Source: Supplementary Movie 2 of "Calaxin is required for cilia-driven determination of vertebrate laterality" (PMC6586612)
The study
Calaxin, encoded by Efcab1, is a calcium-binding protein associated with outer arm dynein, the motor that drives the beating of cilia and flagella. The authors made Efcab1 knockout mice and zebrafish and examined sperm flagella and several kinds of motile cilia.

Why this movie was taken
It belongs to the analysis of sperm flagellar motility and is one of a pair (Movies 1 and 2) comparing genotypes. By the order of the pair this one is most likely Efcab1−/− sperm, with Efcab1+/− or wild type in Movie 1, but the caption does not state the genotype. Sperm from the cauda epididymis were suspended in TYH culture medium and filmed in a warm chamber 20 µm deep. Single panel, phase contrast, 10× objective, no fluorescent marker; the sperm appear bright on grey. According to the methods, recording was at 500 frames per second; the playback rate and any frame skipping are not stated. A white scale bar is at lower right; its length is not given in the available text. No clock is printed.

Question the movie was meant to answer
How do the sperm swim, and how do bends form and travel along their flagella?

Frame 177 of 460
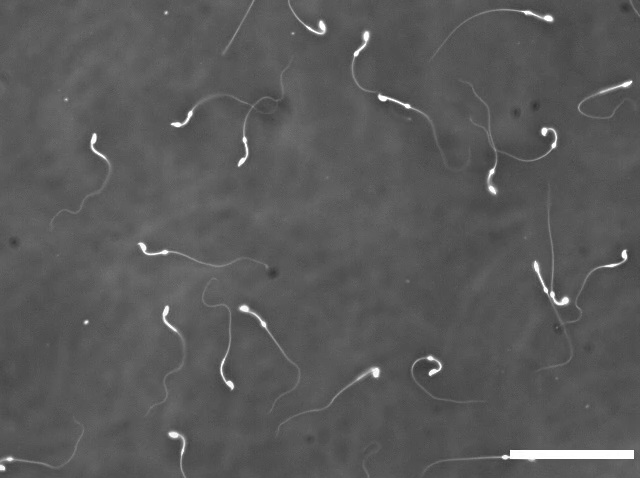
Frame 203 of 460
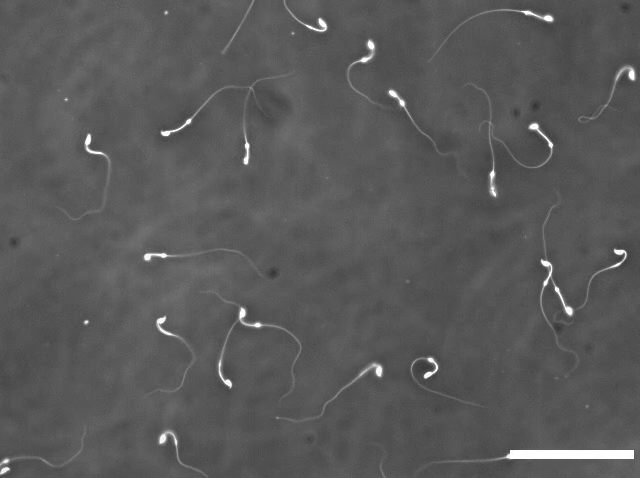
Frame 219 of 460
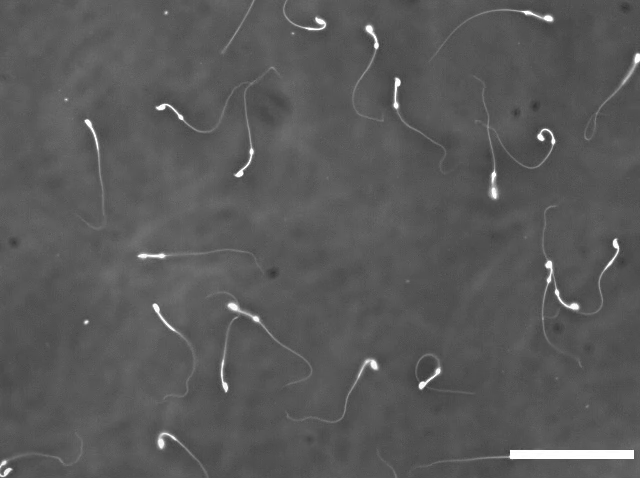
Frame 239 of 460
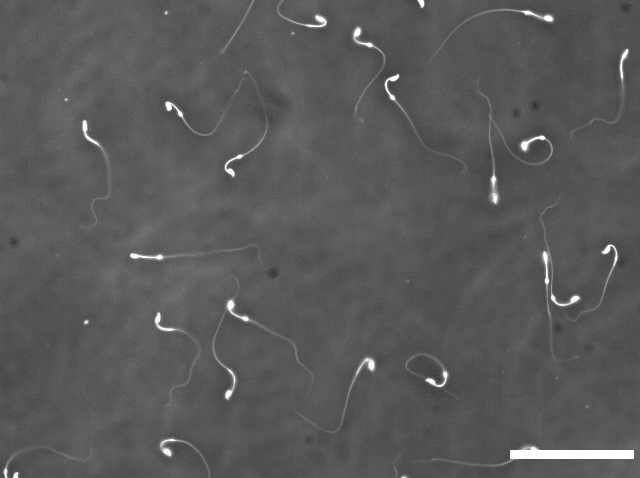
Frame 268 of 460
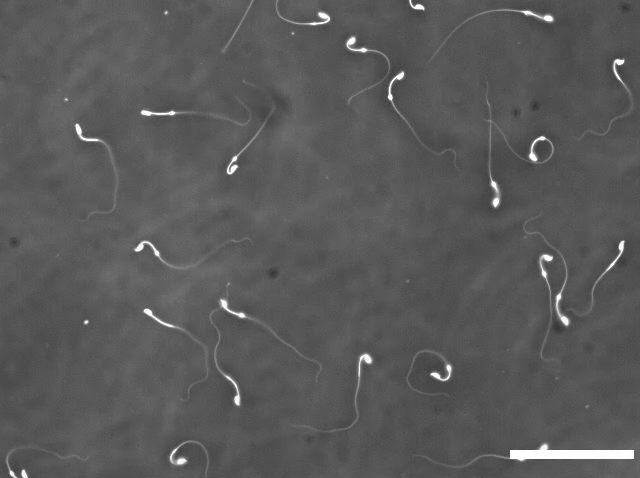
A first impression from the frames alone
An apparent midpiece reversal looks like a held arc rolling over, not dynein switching. Seen: this midpiece holds one curve to about frame 184, looks straight but short at 197-239, then shows the mirror-image curve from about 250-263. While it looks straight, the head-to-bead distance stays near the chord of the earlier arc, by eye about two-thirds of the length of truly straightened midpieces in other cells. Its head and midpiece are also blurred. Inference: a bent midpiece turning about its own chord would look like this, bend to edge-on line to mirror image, with no opposing doublet sliding. The notes suggest tilt, but not that a reversal of bend sign could itself be a roll. If so, the two-dimensional record overcounts switches and straight pauses, and the true hold in this cell is even longer.

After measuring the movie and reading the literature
One sperm's "bend reversal" is probably a roll
In one mouse sperm the bend near the head seems to straighten and flip sides, but its end-to-end distance never lengthens, so the curve must have turned through depth, most likely by the cell rolling, rather than unbending in the image plane.

No depth data exist for this movie, so the decisive test, three-dimensional tracking, could not be run. What follows rests on one cell of seven tracked, and on one of 23 changes of bend direction.

Mouse sperm swim by bending the midpiece alternately to either side. When a curve seems to straighten and reappear as its mirror image, the usual reading is that the motors on one side have given way to those on the other. The first reader proposed instead that a held curve had rolled over.

The cell is the head-down sperm whose tail crosses that of a curled neighbour. I tracked its head and the bead that ends the midpiece, and traced the midpiece between them. The curve falls from +4 px, crosses zero near frame 246 and reaches -7 px. Straightening in the image plane must bring head and bead 26 px apart; this cell does so only later, at frames 405-416. During the sign change the distance stays at 17.9±0.5 px and never exceeds 19.3. A midpiece does not shorten, so the missing length lies in depth. The midpiece image is also one and a half times wider then, while the bead stays sharp, and the head tip changes side. An in-plane motor switch is excluded for this event.

That the whole cell rolled is the likeliest account, not proven. Three results went against it or weakened it. The bend behind the bead mirrors the midpiece (r = -0.99), but ordinary beating cells often do nearly the same, so this carries little weight. After frame 340 that bend relaxes while the midpiece stays curved, so the tail is not one rigid shape. The head does not brighten as reported for rolling sperm, although the signal is partly saturated. A bend direction circulating around the tail without roll, which would need motor activity, remains possible at about 9%. Why the cell turned, and whether its motors were silent, is untested.

The event is rare: the other 22 reversals in this movie and all 46 in Movie 1 pass through nearly full length. Two-dimensional records therefore miscounted a switch in this cell, but general overcounting is not shown. If roll is right, one bend lasted from frame 1 to about 404.

The source paper reports transient arrest of pro-hook bends and plots signed two-dimensional curvature for one cell per genotype; the passages, figures and supplement text checked do not discuss roll. Babcock and colleagues already described apparently linear mouse sperm waveforms during rolling. What is left is a single example with a long-held bend, useful as a caution when scoring arrested sperm.

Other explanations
1. Planar active reversal (dynein switch in the image plane), about 1%: predicts the chord rising to about 26 px; observed maximum 19.3. Excluded for this event.

2. Bend direction circulating round the axoneme without roll of the cell, about 9%: gives the same midpiece projection and would be dynein activity. The change of side of the head tip speaks against it, but the tip could follow the midpiece tangent, and the head face cannot be read at this resolution. The segments' changing ratio and the later independent unbending of the principal piece leave room for it.

3. Midpiece straightened but tilted about 47 degrees, then rebent to the other side, about 4%: needs the tilt to mimic the arc's chord throughout. Width profiles did not separate it; the sharp head tip is mild evidence against.

4. Tracing or compression artefact, about 1%: raw frames show the same.

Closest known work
PMC4354980 (Babcock 2014, opened), nearest: mouse sperm in 20 µm chambers; traces are stated to be 2D projections, and "apparently linear waveforms" occur during the roll between head faces, as the wave rotates into z. Same: apparent straightening from roll. Differs: beating sperm in which roll is tied to each beat and the head brightens. Left as new: one long-held bend, in a presumed Efcab1-/- cell, whose 2D sign flips at constant chord.

PMC6023239 (Muschol 2018, opened): holography of mouse sperm; large z excursions, alternating CW and CCW rolls. Same: non-planarity and roll. Differs: direct 3D; no held-arc sign flip in the passages read.

PMC11809349 (opened): simulations; rotation hides waveform asymmetry, 2D measures can mislead.

PMC8387022 and PMC10061002: abstracts only (bovine rolling; calaxin and bend initiation in sperm).

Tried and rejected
First looked at the wrong cell (right-hand trio), corrected in a check.

Principal-piece mirroring as proof of roll: rejected after the control. Ordinary beating cells C, D, E, F give r = -0.80, -0.82, -0.87, -0.91 with best lags of only 2-6 frames; partner and G show no whole-movie correlation (0.18, 0.09).

Head brightening as a roll marker: not found.

General overcounting of switches: not supported, 1 of 23 in Movie 2 and 0 of 46 in Movie 1. However, 11 of 22 other Movie 2 reversals and 5 of 46 in Movie 1 include a short phase (chord at most 0.75); bending and tilt were not separated in that count. Cells C, E and F also show straight-but-short epochs with modest broadening (FWHM 3.0-3.25 against 2.5-2.75).

One Movie 1 track (f) failed and was dropped. Width profiles did not separate an edge-on arc from a tilted rod.

